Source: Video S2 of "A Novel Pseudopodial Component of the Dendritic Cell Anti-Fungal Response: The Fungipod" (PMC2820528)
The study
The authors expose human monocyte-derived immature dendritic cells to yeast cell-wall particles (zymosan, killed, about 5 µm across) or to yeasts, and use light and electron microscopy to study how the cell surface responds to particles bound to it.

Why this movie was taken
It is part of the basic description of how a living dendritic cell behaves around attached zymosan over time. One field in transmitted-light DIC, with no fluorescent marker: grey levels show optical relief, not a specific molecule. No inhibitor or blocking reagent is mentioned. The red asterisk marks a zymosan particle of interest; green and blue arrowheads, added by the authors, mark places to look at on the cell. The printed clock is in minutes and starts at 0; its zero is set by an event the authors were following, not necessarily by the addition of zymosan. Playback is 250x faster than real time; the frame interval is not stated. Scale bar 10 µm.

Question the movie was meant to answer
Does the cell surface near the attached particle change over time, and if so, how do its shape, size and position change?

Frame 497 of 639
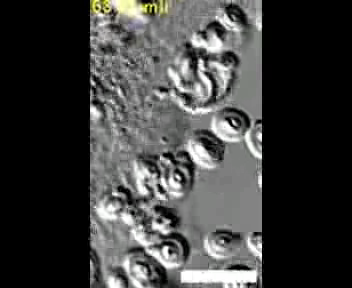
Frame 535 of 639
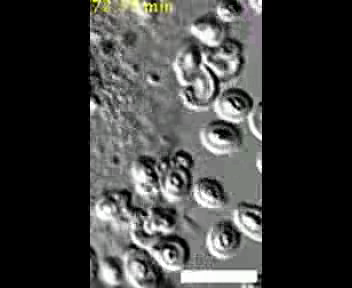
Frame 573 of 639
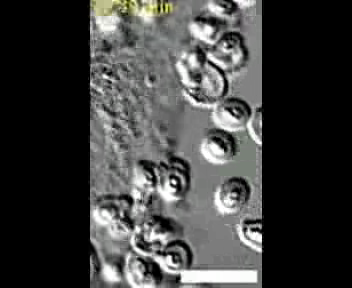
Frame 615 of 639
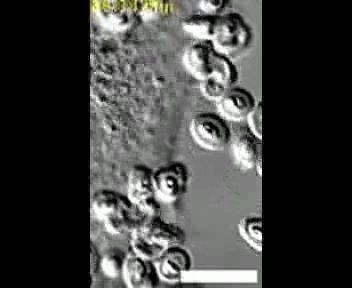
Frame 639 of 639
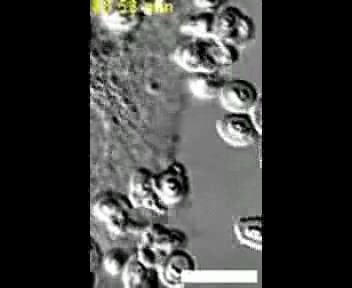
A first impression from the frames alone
The protrusion appears to slide past two nearly fixed spots in the lamella. Seen: two small round spots lie in the smooth lamella between the two particle sites and can be matched from about frame 493 to the end. Between frames 529 and 639 their spacing stays near 8 µm and each moves about 1-1.5 µm or less. Over the same interval the thick lobe moves roughly 3 µm along the margin past them, and the distance from marked particle to cluster core grows by about 4 µm. Inference: if the margin between the sites were simply stretching, the spots should separate too. They do not, so the protrusion may be carried over a fairly stationary lamella by surface or cortical flow, or may travel by assembling at one side and disassembling at the other. The notes left transport and margin spreading unresolved, and the spots act as internal reference marks. They could be podosomes, other adhesions, vesicles or granules on the glass; DIC cannot tell.

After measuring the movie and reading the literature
Lamella spots are not fixed reference marks
In one movie, two small dark spots near a yeast-bound dendritic cell protrusion keep about the same average spacing, but one jitters like a loose granule, the other drifts to the cell edge, and the protrusion appears mostly to shorten and swing, so sliding past them is not shown.

What could not be tested comes first: this is one protrusion in one movie, in one DIC plane with no marker, so neither the insertion of the base nor the identity of the spots can be established.

The reader proposed that a fungipod, the thick lobe by the marked zymosan particle, slides about 3 µm along the dendritic cell margin past two nearly fixed spots, so that the lamella is not stretching and the lobe is transported over it.

The spots exist. Both can be followed from about frame 505, and their mean spacing is unchanged: 7.90 µm to 7.93 µm over frames 529-639, trend -0.08 µm (95% interval -0.51 to +0.35). The marked particle and cluster core separate by about 5 µm, of which 4.2 µm is the marked particle.

But they are poor fixed marks. The upper one has little net shift yet roams over 1.9 x 2.1 µm in steps of 0.47 µm rms, with a mean squared displacement that levels off near 1.1-1.3 µm². It is probably a vesicle or granule (inference) and not an adhesion on the glass. The lower one steps only 0.11 µm but drifts 2.3 µm to the margin between frames 449 and 639, loses its crisp relief, and merges for a time with a dark process beside the cluster. It may be one object throughout; this is not proved.

Nor does the lobe clearly slide. Its upper boundary moves 0.1-0.5 µm net while its free lower end withdraws 2.4 µm; the foot moves 1.5 µm, mostly outwards. By eye it shortens and swings. Against this reading, a template on the lobe body moves 2.8 µm, near the reader's 3 µm, and the upper boundary makes a 1.3 µm excursion at frames 575-590. The source paper describes fungipods as growing, moving, rotating, kinking and coiling, so reshaping is expected.

The argument against stretching has some force: uniform stretch between foot and core would add about 1.3 µm to the spacing, which the mean excludes. But it assumes passive markers on the line between the sites, and the upper spot is neither steady nor on that line. Transport, a small base shift and uneven spreading all stay open, without positive evidence for transport.

No sliding fungipod was seen in 0 of 4 other movies, three of which cannot test it. In Video S1, 4 of 4 bound particles pass spots that stay put, but those spots look like debris or optics. Figure 1I comes from this movie but ends at 60 min, before the window. Surface transport by actin flow is known.

Verdict: spots and mean spacing confirmed; fixed marks and sliding not supported.

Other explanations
1. Base carried over a stationary lamella by surface or cortical flow, or by assembly and disassembly (10-15%). FOR: uniform stretch between foot and core (+17%, calculated) would predict about +1.3 µm spot spacing, outside the measured interval; foot moves 1.5 µm; bound particles in S1 move past fixed spots. AGAINST: the upper spot moves that much on its own; the spots are not on the line joining the sites; the net upper boundary shift is small and the foot moves mostly outwards.
2. Margin spreading or uneven stretch between the sites (10-15%). FOR: the lower clusters drift down together while upper objects drift up (core 1.2 µm, next particle down about 2 µm). AGAINST: lower spot follows neither side in y (0.7 µm range); the margin near y 118-150 is roughly steady.
3. One or both spots are dirt on glass or optics (5%). FOR: S1 and S6 contain static relief-free dark spots, some in cell-free background, and the late lower spot looks like them. AGAINST: the upper spot moves; no isolated spot is seen at the late lower position in earlier medians, although cell material overlaps it.
4. Podosomes or adhesions. AGAINST for the upper spot: 0.5 µm steps within about 17 s. Not excluded for the lower.
5. Stage drift. AGAINST: objects move in opposite directions in the same frames. A particle at lower left moves 0.6 µm up; no clean fixed mark was found in S2.

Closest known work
Nearest opened: PMC2820528 (source; passages and figures). Same movie; reports growth, movement, rotation and kinking of fungipods; does not report spots or base translation. Nothing is left as established new: only the unpublished measurement that the mean spot spacing stays constant.
PMC5299216 (opened, passages): beads bound to the fibroblast lamellipodium are carried rearward by actin-driven flow, average 46.6 nm/s; same kind of process as the proposed transport, but rearward, and far faster than 4.2 µm in about 16 min (about 4 nm/s) here.
PMC2518865 (abstract only): virus particles moved along actin-rich protrusions.
PMC5155589 (abstract only): endogenous granules in Acanthamoeba tracked, superdiffusive; unlike the confined motion here, but shows why a granule is a poor fixed mark.
PMC10202956 (abstract only): podosome dynamics in immune cells.

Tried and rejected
Small-radius peak tracking of the upper spot lost it near frame 569 and 625-633 and was replaced by template matching. A left-edge dark spot in S2, tried as a drift control at (129,38), wandered by 5-6 px between windows and was not used. The lobe lower-edge measure after frame 620 (y=105 at 625-639) was set aside because a free particle lands there. The search for a pre-existing static spot at the late lower position was ambiguous. Not run: lobe angle, texture flow of the lamella, the same tracker on both spots.

